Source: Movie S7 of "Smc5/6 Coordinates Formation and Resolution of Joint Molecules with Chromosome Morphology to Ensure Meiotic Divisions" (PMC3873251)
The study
The authors deplete subunits of Smc5/6, a complex related to cohesin and condensin, specifically in meiosis of Saccharomyces cerevisiae (SK1 strains), and examine recombination, chromosome segregation and cohesin.

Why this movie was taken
It belongs to a set comparing cohesin in living wild-type, smc5 and nse4 cells; this one is nse4 (strain Y3047), in which the Nse4 subunit is depleted by placing its gene under the CLB2 promoter, which is repressed in meiosis. Green is Rec8-GFP, the meiotic cohesin subunit. Magenta is two proteins in the same colour: CNM67-mCherry, a spindle pole body component used to assess spindle length, and Pds1-tdTomato (securin), used to stage anaphase I onset. Single panel. Cells were kept in sporulation medium for 6-8 h, then imaged at 30°C as 6-7 planes 1 µm apart, shown as projections. The stated protocol is every 5 min for the first 90 min, then at longer intervals (20, then 45 min). No clock or scale bar is visible in the frames supplied.

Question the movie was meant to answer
How do the level and location of Rec8-GFP change over time in an Nse4-depleted cell, relative to the Pds1 and spindle pole signals?

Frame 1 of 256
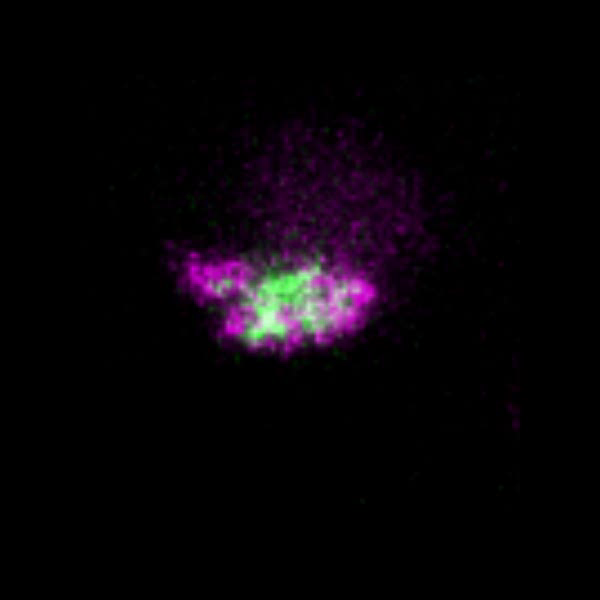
A diploid yeast cell is in meiosis with its cohesin still intact. Rec8 is the cleavable subunit of the ring that holds sister chromatids together, and arm cohesin distal to crossovers keeps homologues linked. Separase is held inactive by securin, Pds1. Normally the APC/C destroys Pds1 at anaphase I, separase cuts Rec8 on the arms, and homologues part, while shugoshin-PP2A shields centromeric Rec8 until meiosis II. Nse4 depletion cripples Smc5/6, which in other work helps resolve joint DNA molecules. The movie asks whether Rec8 still leaves on schedule once Pds1 is gone and the poles separate.

Here Rec8-GFP is abundant and concentrated in irregular, thick masses in the middle of the nucleus, as expected for cohesin along whole chromosomes rather than only at centromeres. The shared Pds1/CNM67 signal fills a broader nuclear region and extends past the Rec8 mass at both ends, with only a faint haze in the adjacent cytoplasm. So broad a signal is mostly Pds1, since CNM67 would be confined to small spots, so separase is presumably still restrained. The cell is therefore before anaphase I, probably late prophase or metaphase I; I cannot resolve the pole bodies well enough within the Pds1 signal to measure a spindle and choose between them.

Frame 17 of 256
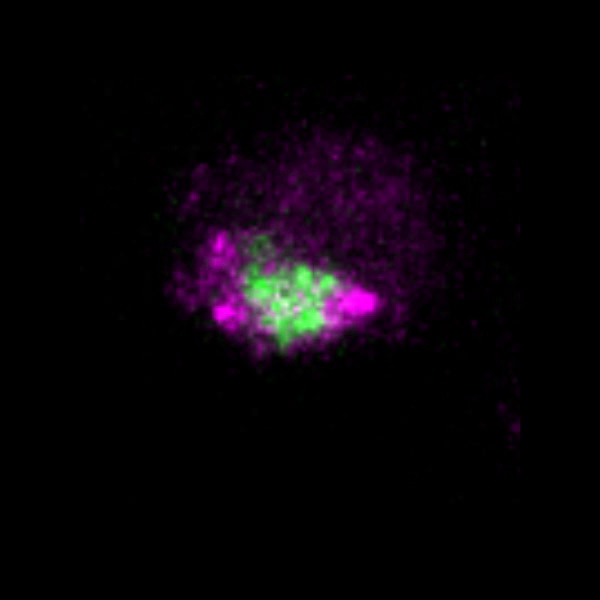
The cell now appears to have a bipolar meiosis I spindle with its cohesin intact. Two compact, bright foci flank the Rec8 mass on opposite sides, the likely CNM67-marked pole bodies that I could not pick out earlier. A weaker third patch lies beside the less bright pole, probably Pds1 in the nuclear lobe there, so assigning that pole remains tentative.

Diffuse Pds1 over and around the chromosomes has thinned by only about a sixth to a fifth, while the cytoplasmic haze is as strong as before over a wider area, and the cell's total shared signal has not fallen. Pds1 shifting within the cell, with more signal at the poles, fits this better than bulk APC/C-driven destruction, although the shared channel cannot exclude a small early loss.

Rec8 remains strong and has gathered into several clumps in one mass between the foci, about a tenth smaller in area and without splitting toward them. Homologues therefore seem still linked, as in metaphase I, with chromosomes probably compacting or being drawn together by the spindle. With no clear cohesin loss, I see no sign yet of extensive separase cleavage, and this is too early to call Rec8 persistence abnormal.

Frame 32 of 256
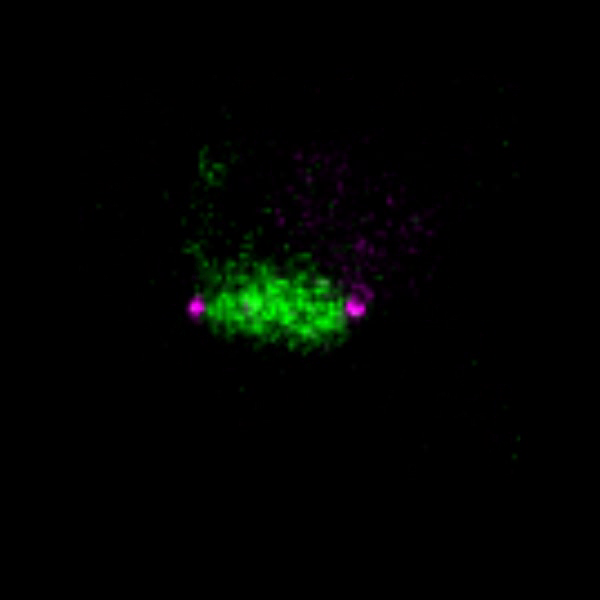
The cell has destroyed its securin and is entering anaphase I. Diffuse Pds1 in the nucleus drops to about a twentieth in a single interval, including the extra lobe patch, leaving two sharp CNM67 foci. This supports the earlier pole assignment and favours APC/C-driven destruction over Pds1 moving within the nucleus. The poles are about a fifth farther apart, so the spindle has probably begun to elongate.

Separase should now be free, yet Rec8 keeps more than nine-tenths of its signal and spans almost the whole pole-to-pole distance. It has lost its discrete clumps and become a grainy, continuous mass. This is not in itself a sign of blocked cohesin removal: the paper's wild-type cell also has full, continuous Rec8 at its first time point without Pds1. Separase may only just have been released, or cut Rec8 fragments may not yet be degraded.

What differs is the spindle. The wild-type poles have already more than doubled their separation at that step, with Rec8 drawn out between them, whereas here they have barely parted. Unresolved DNA linkages resisting the spindle could explain that, but so could a spindle caught earlier in elongation or tilted in the projection.

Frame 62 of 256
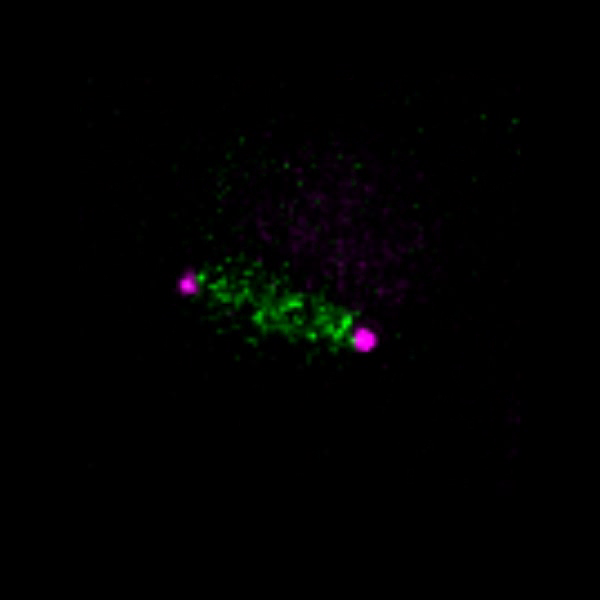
Separase is now probably cutting Rec8 in bulk. With Pds1 still absent, the Rec8 mass first dims to about 60% while keeping its shape, then to under 40% as it breaks into a sparse, narrower, patchy band. This loss favours ongoing cleavage and degradation that lagged slightly behind Pds1 destruction over a sustained block to cohesin removal. GFP bleaching may contribute, but would not readily explain the patchiness.

The remaining Rec8 still bridges most of the spindle instead of splitting into two sets. Brighter patches lie just inside each pole, one small and one larger. They may be protected centromeric cohesin arriving with the leading kinetochores, but comparable patches remain mid-spindle, so this is tentative.

The CNM67-marked poles are only about 15% farther apart, most of that gained in the later part of the interval, and the spindle has tilted. In the paper's wild-type cell, by the time Rec8 has halved it has parted into two sets near poles more than twice as far apart as in metaphase. The short spindle here is therefore hard to read as ordinary anaphase I. Chromosomes may remain stretched along it, held by unresolved DNA joints or residual arm cohesin; without a DNA marker I cannot tell.

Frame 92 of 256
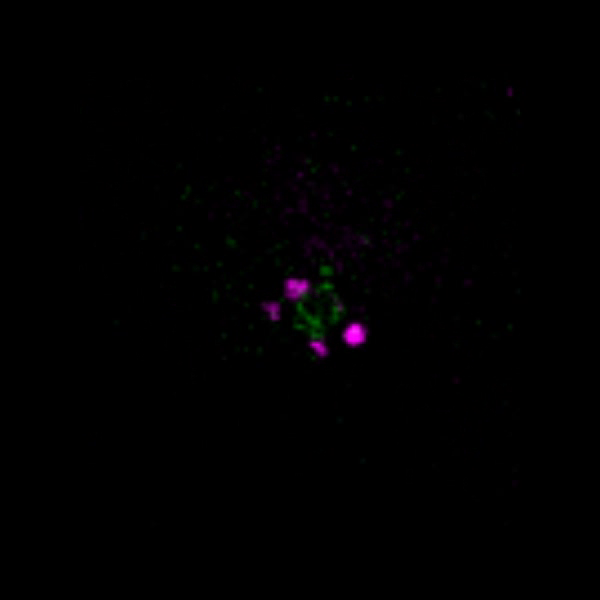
The cell is moving on to meiosis II although its Rec8-marked chromatin has not visibly divided. The meiosis I poles first collapse toward each other, to about 40% of their former spacing, while each CNM67 signal lengthens or becomes double. Two pairs of foci then resolve around the Rec8, most simply the duplicated spindle pole bodies parting to build two meiosis II spindles.

The collapse probably reflects breakdown of the meiosis I spindle without segregation. The paper's nse4 cell with labelled tubulin and histone does the same: a thin, extended spindle gives way to a short one inside a single, lobed chromatin mass. Here a faint trail of Rec8 stays outside the weaker pole after it moves inward, so some chromatin seems left behind by the returning pole. Spindle breakdown may therefore explain the return without recoiling chromatin; elastic DNA joints could add to it, and tilt in the projection may exaggerate the shortening.

Rec8 has dimmed further, to less than a tenth of its starting signal, fitting continued cleavage plus some bleaching, but a patchy network persists centrally among all four poles. It may be protected centromeric cohesin on unsegregated chromosomes, or uncleared arm cohesin. Pds1 shows no clear nuclear return.

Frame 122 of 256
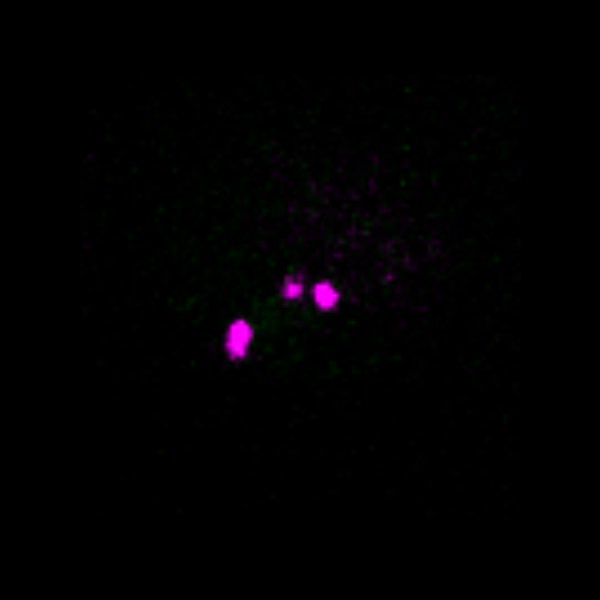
The cell has now lost nearly all its remaining Rec8, so the cohesin that outlasted the first division was still removable. The patchy network falls to a weak haze of a few per cent of the starting signal between the poles, then gets no fainter. This drop is only slightly steeper than earlier ones, so it may simply end the decline begun after Pds1 loss, by cleavage plus bleaching. A second round of separase activity, cutting centromeric cohesin at anaphase II, is possible but not shown: Pds1 never visibly reaccumulates in the nucleus to mark a second securin destruction, and in the paper's wild-type cell Rec8 also nears background before four poles are seen.

The four CNM67-marked poles regroup as the Rec8 fades, forming two close pairs that move farther apart and then stay near that distance. Each pair could be one short meiosis II spindle, or neighbouring ends of two elongated spindles lying side by side. The summed CNM67 signal also roughly doubles, which may reflect the expansion of the pole bodies in meiosis II known from other work (PMC10890087).

Rec8 fades without splitting into separate sets. In other Smc5/6 mutants chromosomes stay together even though Rec8 is removed (PMC3820751), so unresolved DNA joints are a likelier tether than cohesin, though chromatin itself is unmarked here.

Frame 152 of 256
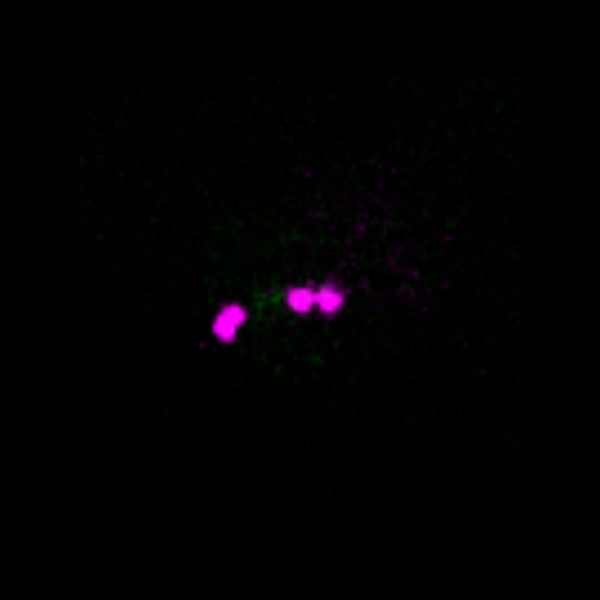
The cell has largely stalled in a late, four-pole state, with its cohesin almost gone and no further pole separation to speak of. The two CNM67 pairs stay about the same distance apart while swivelling slightly, and neither pair opens into a long spindle. If each pair is a meiosis II spindle, it is not elongating; if they are neighbouring ends of two parallel spindles, those are holding their length. The weaker pole of one pair becomes as bright as its partner, which may only reflect a shift in depth.

A faint, shifting trace of Rec8 remains between the pairs, ending beside the inner pole, but it neither rebuilds nor splits into sets. It could be a little uncleaved cohesin on undivided chromatin or weak background. Pds1 does not return to the nucleus. A lack of further segregation with so little Rec8 left would fit persistent DNA linkages, though unmarked chromatin leaves this inferred.

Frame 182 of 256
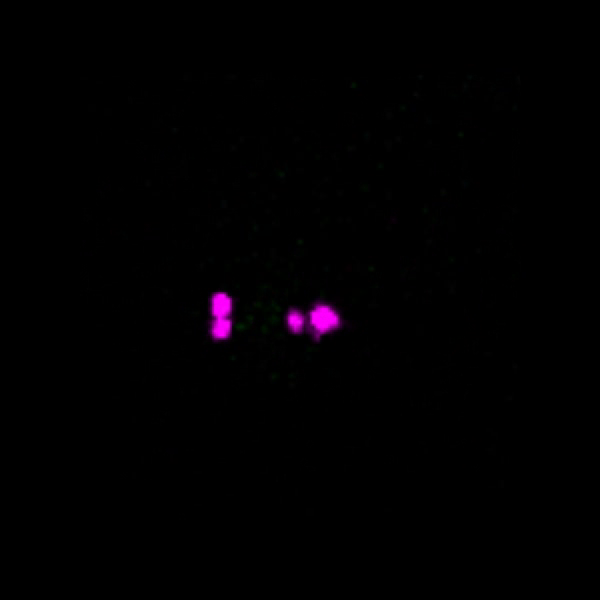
The cell remains in its four-pole state with no lasting spindle elongation. The two CNM67 pairs move slightly farther apart and then return to about their former spacing, and neither pair opens into a long spindle.

The pair away from the inner pole has swung nearly crosswise to the line joining the pairs, while the other lies roughly along it. That arrangement slightly favours two short meiosis II spindles at different angles over two equal, parallel elongated ones, though a projection cannot settle it. The inner pole has become smaller and about half as bright as its partner, perhaps from a change in depth or an uneven amount of CNM67.

Rec8 neither rebuilds nor gathers near any pole. The scattered specks between the pairs are fainter than before, but the haze of the whole cell dims with them in both channels, so this cannot be read as a further step of cohesin removal. With so little detectable cohesin and no sustained pole movement, persistent DNA linkages remain plausible, but the spindle may equally have stopped working or begun meiotic exit. Pds1 still does not visibly return.

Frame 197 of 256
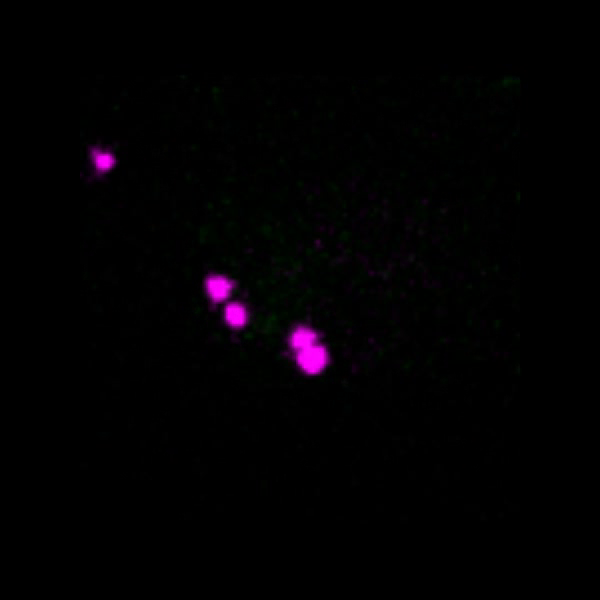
The cell is still in its four-pole state, and its two CNM67 pairs have turned relative to each other without moving apart. The line joining them has rotated by roughly a third of a right angle at about the same length, while one pair turned by a similar amount the opposite way. The nucleus has therefore not simply turned as a rigid body. One pair opens by nearly half and the other closes by about a fifth, as tilt could produce.

Both pairs now lie nearly parallel, oblique to the line joining them, so the crosswise arrangement I used to favour two short meiosis II spindles was transient and carries less weight. The inner pole has regained much of its size and brightness, pointing to depth rather than an uneven amount of CNM67.

A fifth focus appears well away from the pairs and outside the haze that marks this cell's cytoplasm. Four poles complete the meiotic set, so this is most likely a pole body of a neighbouring cell, though an extra or detached pole cannot be excluded.

Only a barely detectable Rec8 haze persists between the pairs, with no rebuilding. The faint speckle in both channels beyond the poles is too weak and scattered to indicate Pds1 return.

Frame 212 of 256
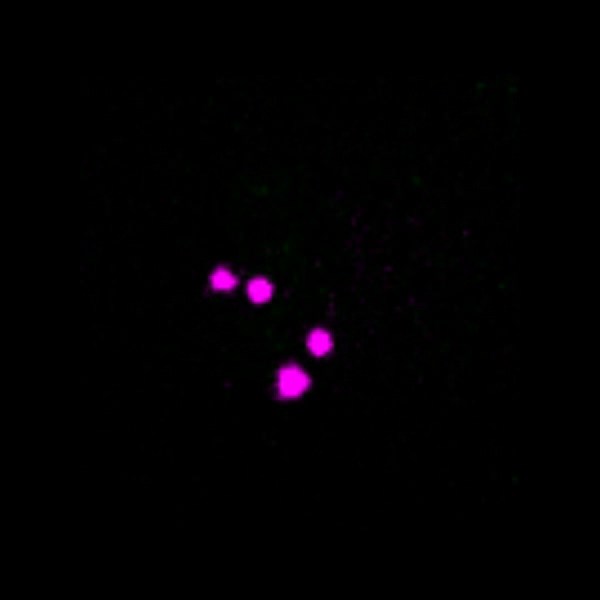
The cell keeps its four poles, and its two CNM67 pairs open while continuing to turn independently. From lying nearly parallel, they have swung in opposite directions and now sit steeply angled to each other. The pair that nearly touched has opened to about twice its former spacing, while the other widens by roughly a fifth. The distance between pairs barely rises, so any elongation is local and modest.

This could be limited meiosis II spindle elongation, but tilt toward the image plane could produce much of the widening. Poles loosened by spindle disassembly during meiotic exit would also fit; in other Smc5/6 mutants four spores form around the pole bodies even when the DNA stays outside them (PMC3820751). Without a tubulin or DNA marker, I cannot tell which poles share a spindle.

The fifth focus has disappeared, which fits a neighbouring cell's pole body leaving view or focus. Rec8 is now essentially at background between the poles and Pds1 has not returned, so detectable cohesin is unlikely to be what limits separation; persistent DNA linkages remain only an inference.

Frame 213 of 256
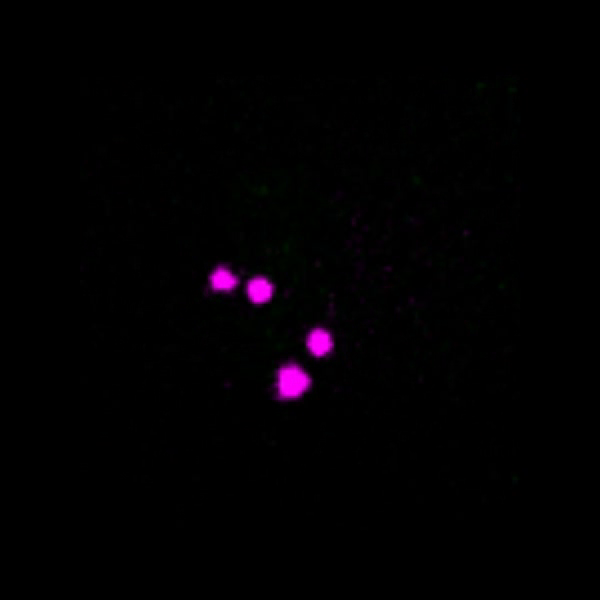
The cell shows no visible change: all four CNM67-marked poles keep their positions, spacing and brightness, Rec8 stays at background between them, and Pds1 does not return to the nucleus. Even the faint background speckle is almost identical, so this is probably the same time point shown again. The match therefore cannot count as further evidence that the spindles have stalled, nor can it tell whether the recent widening within each pair was spindle elongation, tilt or poles loosening at meiotic exit.

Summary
Meiotic cells hold sister chromatids together with Rec8 cohesin. Securin (Pds1) restrains separase until the APC/C destroys it, after which separase cuts Rec8. The movie holds 17 time points for about 15 frames each, without a clock, so I give frame numbers, which are not elapsed time.

At frame 1 the Nse4-depleted cell had abundant nuclear Rec8 and Pds1. By frame 17 probable CNM67-marked poles flanked the Rec8 mass, and by frame 32 Pds1 was gone while Rec8 stayed strong. By frame 62 Rec8 was under 40%, a sparse band still bridging poles only about 1.4 times their frame 17 spacing; wild-type poles reach more than 2.5 times. By frame 92 the poles had collapsed together and become two pairs, as expected for meiosis II, around a Rec8 network of less than a tenth of the starting signal. By frames 107–122 only a few per cent of the Rec8 remained. From there to about frame 197 the four poles brightened and swivelled with little separation. From frame 212 to the end at 256 they spread, each pair to about 60% of the longest meiosis I pole separation or slightly more, with Rec8 at background. Rec8 therefore left while the poles failed to separate far. Persistent DNA joints are a plausible cause, but DNA was unmarked.

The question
This movie answers the question largely for one cell. Rec8 is abundant while Pds1 is present (frames 1 and 17), remains strong just after Pds1 is lost (frame 32), falls to under 40% while the meiosis I poles are apart (frame 62), persists at under a tenth among four poles (frame 92) and is at a few per cent from frame 107. It stays mostly between the poles, never clearly resolving into two pole-associated sets.

The wild-type movie also has full Rec8 at its first time point without Pds1. It then falls to about 50, 24 and 3% at successive time points, against about 60, 37 and 15% here. Removal is thus not blocked and may be modestly slower, but one cell of each, unverified intervals and bleaching leave the delay unproven. The clearer difference is location: wild-type Rec8 parts into two sets and then foci at well-separated poles. Whether centromeric protection is normal cannot be judged without a centromere marker.

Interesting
1. The meiosis I poles return to about 40% of their spacing before four appear (frames 62–92). The nse4 cell with labelled tubulin and histone also collapses its extended spindle inside one chromatin mass, and here some Rec8 trails outside the returning pole. Spindle breakdown without segregation may suffice, with DNA as an added elastic tether. Fairly sure of the collapse; unsure of the cause. Test: follow tubulin, histone and Rec8 together in 3D with and without Spo11. Published work disagrees on whether removing Spo11 restores division in Smc5/6 mutants (yes, including nse4 depletion, PMC3820751; no, for smc6-9, PMC3120815).

2. The poles reach four although Rec8-marked chromatin never visibly divides. The pole cycle seems to run on without waiting for segregation, as reported for smc6 mutants (PMC3820751), and the labelled nse4 cell keeps one main chromatin mass to the end. Fairly sure. Test: follow tagged homologues alongside CNM67.

3. The poles spread only after Rec8 has gone (frames 212–256). They may be late meiosis II spindles, or pole bodies moving with forming spores after spindles disassemble, since spores in smc6 mutants form around poles without DNA (PMC3820751). Low confidence in the cause. Test: image CNM67 with tubulin and a prospore membrane marker.

